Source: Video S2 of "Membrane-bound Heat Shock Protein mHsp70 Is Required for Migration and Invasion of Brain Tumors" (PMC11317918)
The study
The authors examine Hsp70, a heat shock protein that can also sit on the outer surface of tumour cells, in human brain tumours. They image freshly removed tumour pieces, cultured cells and animal models, and test Hsp70 inhibitors.

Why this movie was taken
It follows cells in a piece of a patient's glioblastoma by laser scanning confocal microscopy for about 1 h. It is a zoomed view from the centre of the Video S1 frame. No inhibitor is mentioned. Green should be FITC-labelled anti-Hsp70 antibody, applied to live tissue to mark membrane-bound Hsp70; blue should be Hoechst (DNA, nuclei). The paper's live-tissue protocol also uses TMRM (red, active mitochondria), but the caption does not say whether it is shown here. Colours are inferred from the methods. Single panel; the printed clock runs from 0.0 to 3797.5 s over 156 frames (about 24.5 s apart if evenly spaced). Scale bar 20 µm. The last frame is black apart from the clock and scale bar.

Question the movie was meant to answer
What do Hsp70-stained cells in the tumour piece do over about an hour, in position and shape, if anything?

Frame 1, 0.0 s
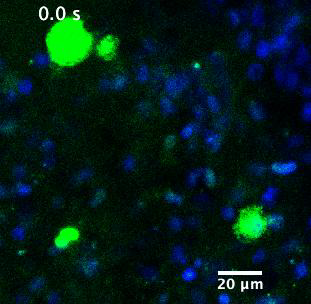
This is a living piece of glioblastoma, in which tumour cells are typically mixed with microglia, infiltrating macrophages and vascular cells. Hsp70 is normally a cytosolic chaperone that uses ATP to refold stressed proteins; in many tumours some of it also reaches the outer plasma membrane. Antibody applied to live tissue should reach that surface pool, or the interior of cells that take it up or have leaky membranes. The recording asks whether the labelled cells move or change shape over an hour, with no inhibitor mentioned.

At the start, strong anti-Hsp70 labelling is confined to a few cells among dozens of Hoechst-stained nuclei, most of whose cells carry little or none. The labelled cells differ: one is rounded and about 20 µm across, with a smaller labelled body, about 10 µm, beside it; another is compact and two-lobed; a fourth, about 15 µm, has a ragged margin and a Hoechst signal overlapping it. Label fills these bodies instead of outlining them, so internalised antibody or a dying, permeable cell is possible, though saturation could hide a membrane rim. The ragged edge may be ruffles or blebs. One frame cannot separate a motile cell from a dying one, nor tumour cell from phagocyte.

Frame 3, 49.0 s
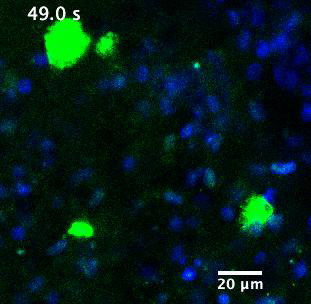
Two labelled cells are crawling through tissue that otherwise holds still. The compact cell draws its two lobes into one body, then lengthens, advancing about 8 µm in 49 s; the ragged cell moves about 5 µm. Surrounding nuclei barely shift, so tissue drift is excluded. The ragged cell first extends two blunt projections between neighbouring nuclei, and its body then fills that space, leaving a smooth front and a frayed rear. This sequence suggests amoeboid crawling, probably by actin-driven protrusion and myosin contraction, and weakens the dying-cell reading. Its small unlabelled hole near the front may be a vacuole or a gap between projections.

At roughly 6–9 µm/min, these cells resemble leukocytes (T cells average about 7 µm/min in microchannels, PMC6510777) more than glioblastoma cells, for which over 20 µm per hour counts as a high-speed burst in patient tumour slices (PMC6301947), but fluid could still be carrying loose cells. The largest cell becomes more angular with little displacement.

The Hoechst signal overlapping the ragged cell stays behind, so it probably belongs to another cell.

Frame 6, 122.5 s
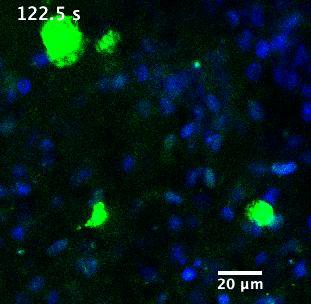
The compact cell is steering itself through the tissue, and now looks like an amoeboid cell with a head and a tail. It advances about 10 µm in 73 s, quickly at first, then slows as it turns and pushes a narrow front toward a neighbouring elongated nucleus. Its rear tapers to a point, and a small labelled speck follows behind it for about 8 µm. The speck is therefore probably tethered by a thin trailing process, like a leukocyte's uropod, whose rear is retracted by myosin contraction. Turning, reshaping and towing a tail make passive flow unlikely.

The ragged cell nearly stops, travelling about 2 µm as it draws in its frayed rear and rounds up; its unlabelled hole disappears, so that was transient. This may be a pause to repolarise, or a block by adjacent cells. The largest cell shifts about 2–3 µm, mostly late, while the label along one edge becomes mottled, perhaps through ruffling or movement out of the focal plane. Motility does not reveal cell identity.

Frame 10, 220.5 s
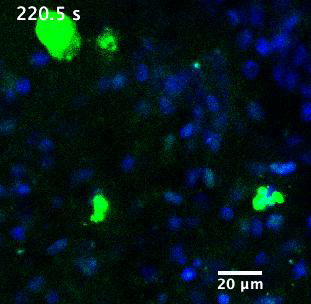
The ragged cell ends its pause and is now working its way around an obstacle. Within 25 s it loses the frayed margin and becomes compact and angular; it then advances along one side of a neighbouring, nearly stationary nucleus and sends a second lobe around the other. By 220.5 s two thick lobes straddle that nucleus, joined by a thin bridge overlapping its Hoechst signal, and the cell's centre has moved about 6 µm. This supports repolarisation over a lasting block. Competing actin-driven fronts probably probe both routes, as leukocytes do elsewhere before retracting one; a phagocyte embracing a neighbour would look similar, but no engulfment is visible.

The compact cell advances about 3 µm early, then stalls against the neighbouring nucleus while its tapered rear shortens and thickens. The trailing speck is drawn in the same direction, supporting a tether and rear contraction.

The largest cell shifts 3–4 µm, mostly in the last 25 s, with its mottled edge trailing, so it too is probably motile.

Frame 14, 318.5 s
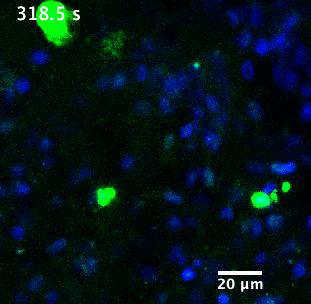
The ragged cell's two fronts are now pulling apart instead of one simply being withdrawn. The thin bridge breaks up within about 50 s, leaving a rounded main body on the near side of the nucleus, a small labelled remnant, and a separate body about 5 µm across, carried roughly 6 µm farther and then nearly still. The leading lobe may have been pinched off under tension, or may still be joined by a process outside the optical section; apoptotic fragmentation or two separating cells also remain possible.

The compact cell breaks its stall: its front broadens beside the neighbouring nucleus, then its rear is drawn in, moving it about 6 µm. The trailing speck fades but is drawn along about 8 µm, ending only a few µm behind the rear, which strengthens the tether reading over shedding.

The largest cell's trailing edge retreats about 6 µm as its mottled flank thins into wisps, strengthening the case for motility. Its smaller neighbour loses its ring-like label and becomes faint, probably by leaving the focal plane, since nearby nuclei keep their focus.

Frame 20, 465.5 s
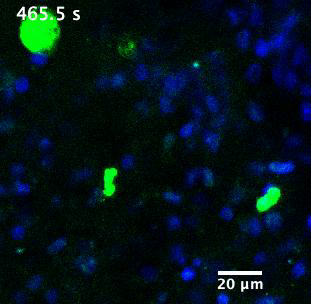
The ragged cell is pulling itself back together, so its far lobe had not been lost. The separate body retreats about 2–3 µm, the main body then advances to meet it, and by 441 s they form one elongated cell, about 13 µm long, beside the nucleus they had straddled. This weakens my earlier pinching-off and apoptotic-fragmentation readings; a process outside the optical section probably kept them joined, although two cells pressing together could look similar.

The compact cell gathers its trailing speck into its rear by about 367 s, then sends out a narrow front, draws in its pointed rear and advances about 7 µm. It becomes waisted, probably squeezing through a tight gap, with a faint labelled tail again left beside the nucleus it has passed.

The largest cell loses its wispy flank, rounds up and changes course, ending against a neighbouring nucleus. Its smaller neighbour moves about 6 µm the opposite way, which argues against shared flow. Its dim label sharpens into a rim with internal spots, consistent with membrane Hsp70 plus internalised antibody.

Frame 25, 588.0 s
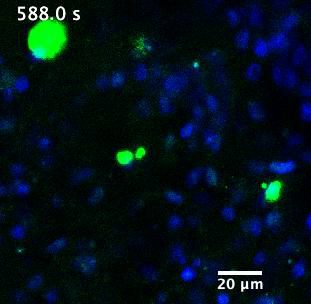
The compact cell now turns sharply and meets an obstacle the way the ragged cell did. It first draws in its rear, shortening from about 13 to 9 µm by 514.5 s, then extends a new front almost at right angles, across a nearly stationary nucleus. By 588 s its main body reaches that nucleus, about 13 µm from its starting point, while a lobe about 5 µm across lies just beyond it. That lobe is fully continuous with the body at 539 s and still touches it at 563.5 s, so it is the cell's own protrusion thinning at its neck, not a fragment. Reorienting without the old front persisting suggests local switching of actin protrusion.

The ragged cell shortens and moves about 4 µm, leaving a roughly 2 µm body beside it from 539 s, perhaps a retraction remnant, bleb or shed fragment. Hoechst overlaps its label again, but ownership is unclear.

The largest cell stays round and glides 4–5 µm, slowing as it partly overlaps the neighbouring nucleus. Its smaller neighbour moves about 6 µm and its rim breaks into irregular speckles, so the membrane-rim reading remains tentative.

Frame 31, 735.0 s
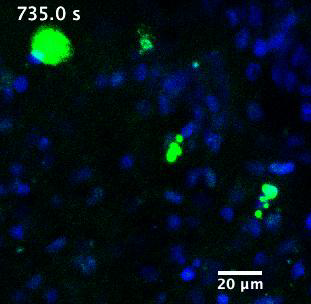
The compact cell is crawling by sending its front ahead and letting its body catch up. Its body advances only about 4 µm by 661.5 s while the leading lobe pulls ahead by about 8 µm; the body then stretches to the lobe's position as another small lobe appears farther on. It surges up to 8 µm per 24.5 s, then turns toward another nucleus, finishing about 22 µm away. The lobe leading its body along the same route strengthens the hidden-connection reading. The nucleus it crossed stays behind, so that Hoechst signal belongs to another cell.

The ragged cell barely moves until 686 s. The small body beside it touches its margin from about 612 s and is absorbed by 735 s, so it was probably a bleb or process and not a shed fragment. The cell becomes lobed, then extends a row of small labelled bodies to about 12 µm from its centre. These may be a narrow process weaving through the optical section; blebbing or fragmentation would look similar.

The largest cell moves about 3 µm off its neighbouring nucleus, with a newly mottled edge facing forward, consistent with ruffling. Its smaller neighbour brightens into a mesh-like patch, perhaps by entering focus.

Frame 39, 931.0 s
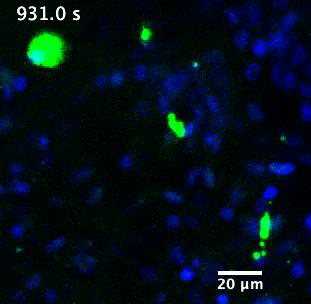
The ragged cell is now squeezing through a narrow gap between two nuclei, its body following the path its leading process had opened. Its main body travels about 16 µm, fastest between 759.5 and 808.5 s, then slows as it narrows into a 12 µm spindle; the flanking nuclei hardly shift. New small lobes reach about 13 µm ahead, so fragmentation looks less likely than one beaded, partly out-of-plane process. As the body leaves, its rear is drawn out into a thin labelled tail ending in a speck beside the nucleus it had overlapped, probably a retraction fibre still attached there; the thread then fades from view and the speck remains. That Hoechst-stained nucleus stays behind, so it belongs to another cell.

The compact cell advances about 10 µm past a nucleus, mostly by 808.5 s. Its front then stays put beside the next nucleus while its rear slowly closes up, suggesting an anchored or blocked front with continued contraction.

The largest cell holds still until about 857 s, then moves 3 µm back over its neighbouring nucleus, so its mottled edge did not predict direction. Its smaller neighbour moves about 4 µm as its mesh condenses into a bright body, by contraction or entry into focus.

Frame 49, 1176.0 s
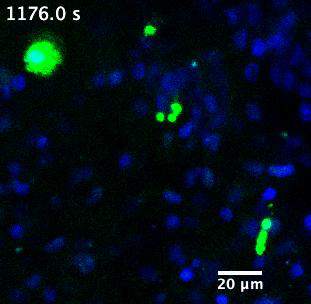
The ragged cell is consolidating its passage through the gap, as material moves from its body into the beaded front. Its leading beads stay nearly in place and merge, and by 1102.5 s they are continuous with the body as a rod about 16 µm long. This strongly favours one connected process over fragmentation. Hoechst overlaps its rear bead from about 1102 s, possibly its own nucleus lagging in the constriction, or a neighbour's above or below.

The compact cell draws away from the nucleus behind it by 980 s, then branches. One small lobe rejoins the body, while another, joined to the body at 1004.5 s, crosses a neighbouring nucleus, loses its visible link by 1029 s and lies on the far side as a body about 4 µm across by 1053.5 s, then retreats about 4–5 µm. Competing protrusions probably explain this, with the second lobe's neck thinning or leaving the optical section.

The largest cell slides over its stationary neighbouring nucleus, then moves partly back. Its label becomes mottled and then refills, so the mottling is reversible, through ruffling or focus. Its smaller neighbour rounds up and moves only about 2 µm.

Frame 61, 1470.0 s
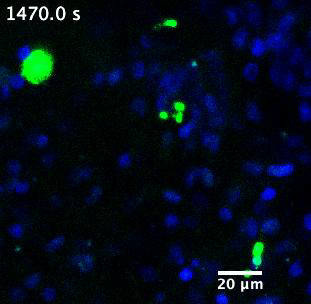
The smaller neighbour has polarised and is now clearly migrating. The rounded cell stretches into a compact front with a faint, irregular tail and advances steadily about 8 µm away from the largest cell, consistent with a protruding front and a contracting rear.

The ragged cell's rear snaps forward about 7 µm by 1225 s, leaving the gap. The Hoechst signal over its rear bead stays behind, so that was probably a flanking nucleus, not its own lagging one. A small lobe appears past the next nucleus and shifts sideways, then both lobe and body nearly stall from 1323 s, probably at another constriction.

The compact cell's main body and detached-looking lobe shift one way until 1323 s, then back together, while nearby nuclei stay put. This supports a hidden link.

The largest cell moves about 5 µm and its frayed edge smooths. A labelled body about 4 µm across appears about 11 µm from its centre around 1298–1323 s and is gone by about 1372 s, probably a brief probing process crossing the optical section. The overlapped nucleus emerges beside the cell, displaced about 5 µm, so my "stationary" description no longer fits; pushing or independent movement could explain this.

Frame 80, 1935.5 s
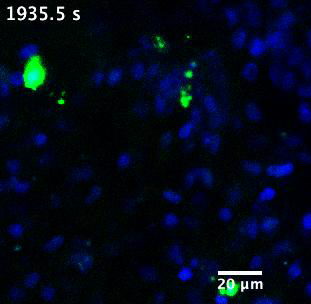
The labelled cells are still repolarising, and the compact cell now reverses outright. Its cluster of labelled bodies moves about 11 µm past a stationary nucleus by 1617 s, then turns and travels about 20 µm back by 1935.5 s, with a small lobe again leading. The bodies reverse together, as expected of one cell swapping front and rear, probably with out-of-plane links.

The ragged cell breaks its stall, running about 16 µm by 1617 s, then slowing and rounding up against another nucleus. It pushes a lobe over that nucleus, and from about 1813 s a small labelled speck emerges at its edge and moves off, ending about 10 µm from the body's centre, either as the tip of a thin process or as a shed fragment. The nucleus it overlapped earlier stays behind, so it belongs to another cell.

The largest cell briefly extends a wisp near 1617 s, then moves about 6 µm the other way, narrowing into a spindle by 1862 s. A central Hoechst signal travels with it, probably its own nucleus. From 1837.5 s a fine process grows from its tip and bends sideways; by 1911 s its end appears as separate specks, about 18 µm from the cell's centre at 1935.5 s, so these are probably the tip of that process dipping out of the optical section.

Its smaller neighbour loses its polarised shape, becomes dim and speckled, and turns back about 10 µm, perhaps partly leaving focus.

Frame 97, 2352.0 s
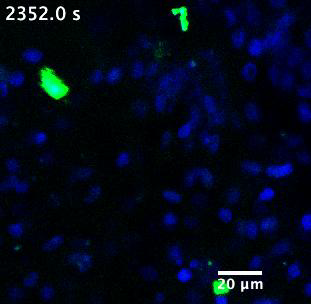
The compact cell has committed to its reversed direction and makes its longest directed run so far. Its string of labelled bodies travels about 34 µm in 416 s, fastest after about 2082 s, at speeds still typical of amoeboid leukocytes elsewhere. By 2352 s the bodies have closed into one hooked rod about 11–13 µm long, strong support for a single cell weaving through the optical section. Hoechst overlaps it where no nucleus lay before, so this is probably its own nucleus.

The largest cell seems to probe before it moves. The specks beyond it draw close by 2082.5 s, then move outward and enlarge; its margin reaches toward them and joins them, and the body surges into their position, covering about 10 µm overall, with a frayed rear. This again fits a process of its own, and the travelling Hoechst signal again fits its own nucleus.

The ragged cell stays rounded, creeping about 4–5 µm, while the speck that came off it moves about 7 µm farther out, mostly between about 2082 and 2180 s, and then stays in place. The smaller neighbour fades, probably leaving focus, since nearby nuclei remain clear.

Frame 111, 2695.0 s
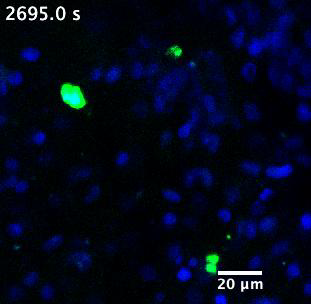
The ragged cell breaks its rounded pause by sending material ahead and then letting its body follow. A small lobe appears in front of it by 2474.5 s, grows as the main body empties, and the two form one elongated cell by 2572.5 s, a net advance of about 12 µm by 2695 s. Its body ends where the speck that came off it sat at the start; that speck has moved another 15 µm or so ahead, changing direction late. Having emerged from this cell and now being followed by it, it is probably the tip of a thin probing process, though no link is visible.

The largest cell advances about 11 µm in steps: it draws in its frayed rear and rounds up, pauses around 2550 s, then stretches and moves fastest at the end. Its nucleus travels with it, often toward the front, as leukocytes do elsewhere when they use the nucleus to find the easiest path (PMC12307229).

The compact cell carries its Hoechst signal along as it leaves the field by 2523.5 s, supporting that nucleus as its own. A faint patch, probably the smaller neighbour, moves about 7 µm and brightens into a compact body, supporting focus loss over loss of label.

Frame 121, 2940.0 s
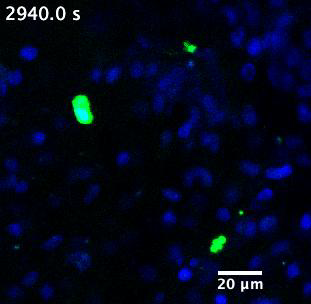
The three labelled cells still in the field have settled into steady, polarised crawling. The ragged cell provides the best evidence so far that its leading speck and body belong together: the speck slips about 13 µm into the space between two nearly still nuclei while the body follows about 9 µm behind the same way, its front ending close to where the speck began. Its two lobes merge into one compact body, as expected if contraction draws the rear forward. A separate fragment cannot be excluded. A weak, diffuse Hoechst signal, about four times that of its surroundings, travels with this body, so part of its own nucleus probably lies in or near the optical section.

The largest cell advances about 8 µm, turning slightly and narrowing into a smooth rod about 13 µm long. Its nucleus stays toward the leading end, strengthening the case that it is its own. At about 2 µm/min, both cells are slower than their earlier surges.

The smaller neighbour moves mostly between 2768.5 and 2891 s, its bright front trailing speckles, then pauses as it condenses into a small body with short rear projections.

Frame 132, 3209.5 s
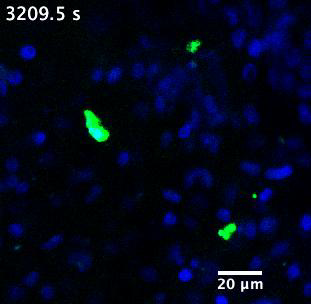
The largest cell advances by sending its front ahead, carrying its nucleus forward, and leaving a tapered rear. It moves only about 2 µm by 3038 s while a faint wisp of label appears just ahead of it, probably a thin protrusion. Its body then pushes into that space, covering most of its 10 µm by 3160.5 s before slowing. Its Hoechst signal stretches along the waisted body and then concentrates in the broad front, perhaps as the nucleus deforms, although out-of-plane rotation could look similar. These bursts mean that "steady" in my last note was too strong.

The ragged cell moves about 7 µm in the direction of its leading speck, which travels about 10 µm and slows beside a nucleus. Their continued shared heading supports a thin connecting process, but none is visible across the roughly 20 µm separation. The body ends three-lobed, probably reshaping its rear.

The smaller neighbour draws in its projections and rounds up, then becomes mottled, with little net movement.

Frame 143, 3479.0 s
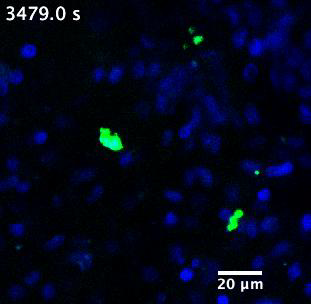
The largest cell is now moving mainly by bringing up its rear. It creeps about 2 µm by 3307.5 s, then advances faster as its tapered rear pinches into a knob and is drawn in. The rear travels about 10 µm but the front only 7, so the body shortens from about 17 to 14 µm, as expected of myosin-driven retraction. Its nucleus stays toward the front, which ends beside a nearly still neighbouring nucleus; the back becomes notched.

The ragged cell lengthens into a beaded chain, then gradually draws in its rear beads, moving about 6 µm into a gap between nuclei. Its leading speck travels about 10 µm in two bursts around a pause near 3332–3381 s. Their separation widens to about 24 µm, with no visible link; since the speck came from this cell, the alternative that now deserves more weight is a motile fragment it has shed, not an unrelated small cell.

The smaller neighbour stretches and moves about 4 µm by 3307.5 s, then stalls and shrinks to a compact body with two faint satellites, which could be processes partly out of focus or shed fragments.

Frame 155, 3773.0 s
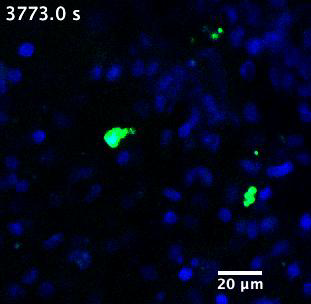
The largest cell turns by replacing its front. It is nearly stationary beside its neighbouring nucleus until 3675 s, then draws in its old rear lobe and pushes a new lobe sideways, which by 3773 s is a frayed process reaching about 10 µm from the cell's centre. Its nucleus stays in the body, now behind the new front, probably because actin-driven protrusion switched site faster than the nucleus could follow.

The ragged cell glides about 13 µm, slowing as it compacts beside a nucleus. Its leading speck moves about 9 µm along a similar heading, mostly by 3626 s, then wavers. Separation narrows to about 20 µm, which again suits a hidden process but cannot exclude a separate fragment.

The smaller neighbour ends its stall with a roughly 7 µm run from 3528 to 3626 s, trailing speckles, then resolves into two spots, possibly parts in focus.

After an hour, these cells still reshape and migrate while most nuclei hold position, supporting viable amoeboid motility; their identity remains unproven.

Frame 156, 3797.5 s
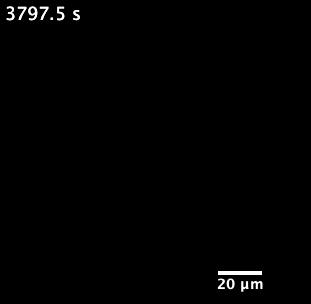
The tissue itself cannot be read at this last time point: anti-Hsp70 label and Hoechst-stained nuclei vanish together within one frame interval, which no cell death, detachment or loss of membrane Hsp70 would do to every cell at once. This is almost certainly an empty final frame, so the biological record ends at 3773 s, with the largest cell's new side process and the ragged cell's hidden link to its leading speck unresolved.

Up to then, the few labelled cells repeatedly polarised, squeezed between nuclei, turned and reversed while most surrounding nuclei held position, so Hsp70-labelled cells in this tumour piece do migrate and reshape within an hour. Actin-driven protrusion and myosin contraction remain inferred. The movie does not show whether Hsp70 contributes to the motility, whether the label is surface-bound or internalised, or whether these are tumour cells or, as their speed and shape probably suggest, leukocytes.

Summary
A few strongly anti-Hsp70-labelled cells crawl between mostly stationary nuclei in this living glioblastoma piece. From the first minute they behave like amoeboid cells: they extend a front, push it into a gap, then draw in the rear. Actin protrusion and myosin contraction probably drive this, but neither is labelled.

The compact cell ends about 74 µm from its start by 1176 s (averaging nearly 4 µm/min), reverses by 1935.5 s, and leaves by 2523.5 s. The ragged cell straddles a nucleus (220.5 s), appears to split (318.5 s), rejoins by 441 s, threads a narrow gap as a rod (1102–1225 s), puts out a small speck from about 1813 s that then travels ahead of it, and loops back to within about 12 µm of its start by 3773 s. The largest cell starts rounded, polarises by 1862 s, then migrates with a probable nucleus of its own. Its smaller neighbour polarises by 1470 s and drifts in and out of focus. Repeated turning and independent headings exclude shared flow. The largest cell's labelled profile shrinks about fivefold, but the whole field's label fades while Hoechst-stained nuclei do not, so this is not evidence of cell shrinkage. The final frame is empty.

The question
Over about an hour, Hsp70-stained cells migrate, turn, reverse, squeeze between nuclei and repeatedly switch between rounded, lobed and elongated shapes. The movie answers this clearly for the four followed cells: compare 0, 465.5, 1176 and 2940 s (the compact cell has left by the last), where they relocate and reshape while most nuclei shift only slightly. Rejoining by 441 s, the compact cell's reversal between 1617 and 1935.5 s, and the largest cell's new front at 3773 s show active control of shape. It answers only partly for labelled cells generally: few are followed in one optical section, and in the wider field of Video S1 several small labelled bodies stay in place throughout. It does not show whether Hsp70 affects movement. Nothing can be read at 3797.5 s.

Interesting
First, speeds of several µm/min, with bursts of 8–9 or more, far exceed those of glioblastoma cells, for which over 20 µm per hour counts as a high-speed burst in patient slices (PMC6301947), and match T cells at about 7 µm/min (PMC6510777). The labelled cells may be leukocytes carrying Hsp70 or having bound or taken up antibody. I am moderately confident. Co-label live tissue for CD45 and lineage markers, then test the tracked cells for tumour mutations.

Second, detached-looking lobes lead, rejoin and reverse with their cell bodies (318.5–441, 1102.5 and 1617–2352 s). Some are seen while still joined, at 539 and 1004.5 s, and the largest cell's specks grow from its tip at 1837.5 s. They are probably parts of one cell weaving through the optical section; I am fairly confident for these cases. The ragged cell's late speck also came from that cell, but with no visible link across 20 µm it may be a process tip or a shed motile fragment. Fast z-stacks with a membrane dye would decide.

Third, label mostly fills cells instead of outlining them, suggesting antibody uptake, Fc-receptor binding or a saturated, out-of-focus surface signal. Uptake of an anti-Hsp70 antibody through endosomes is known in membrane-Hsp70-positive tumour cells (PMC4148261), so filling does not itself argue for leukocytes. My confidence is low. Compare isotype control, Fc block, Fab fragments, imaging at 4 °C and surface-signal quenching, at unsaturated exposure.

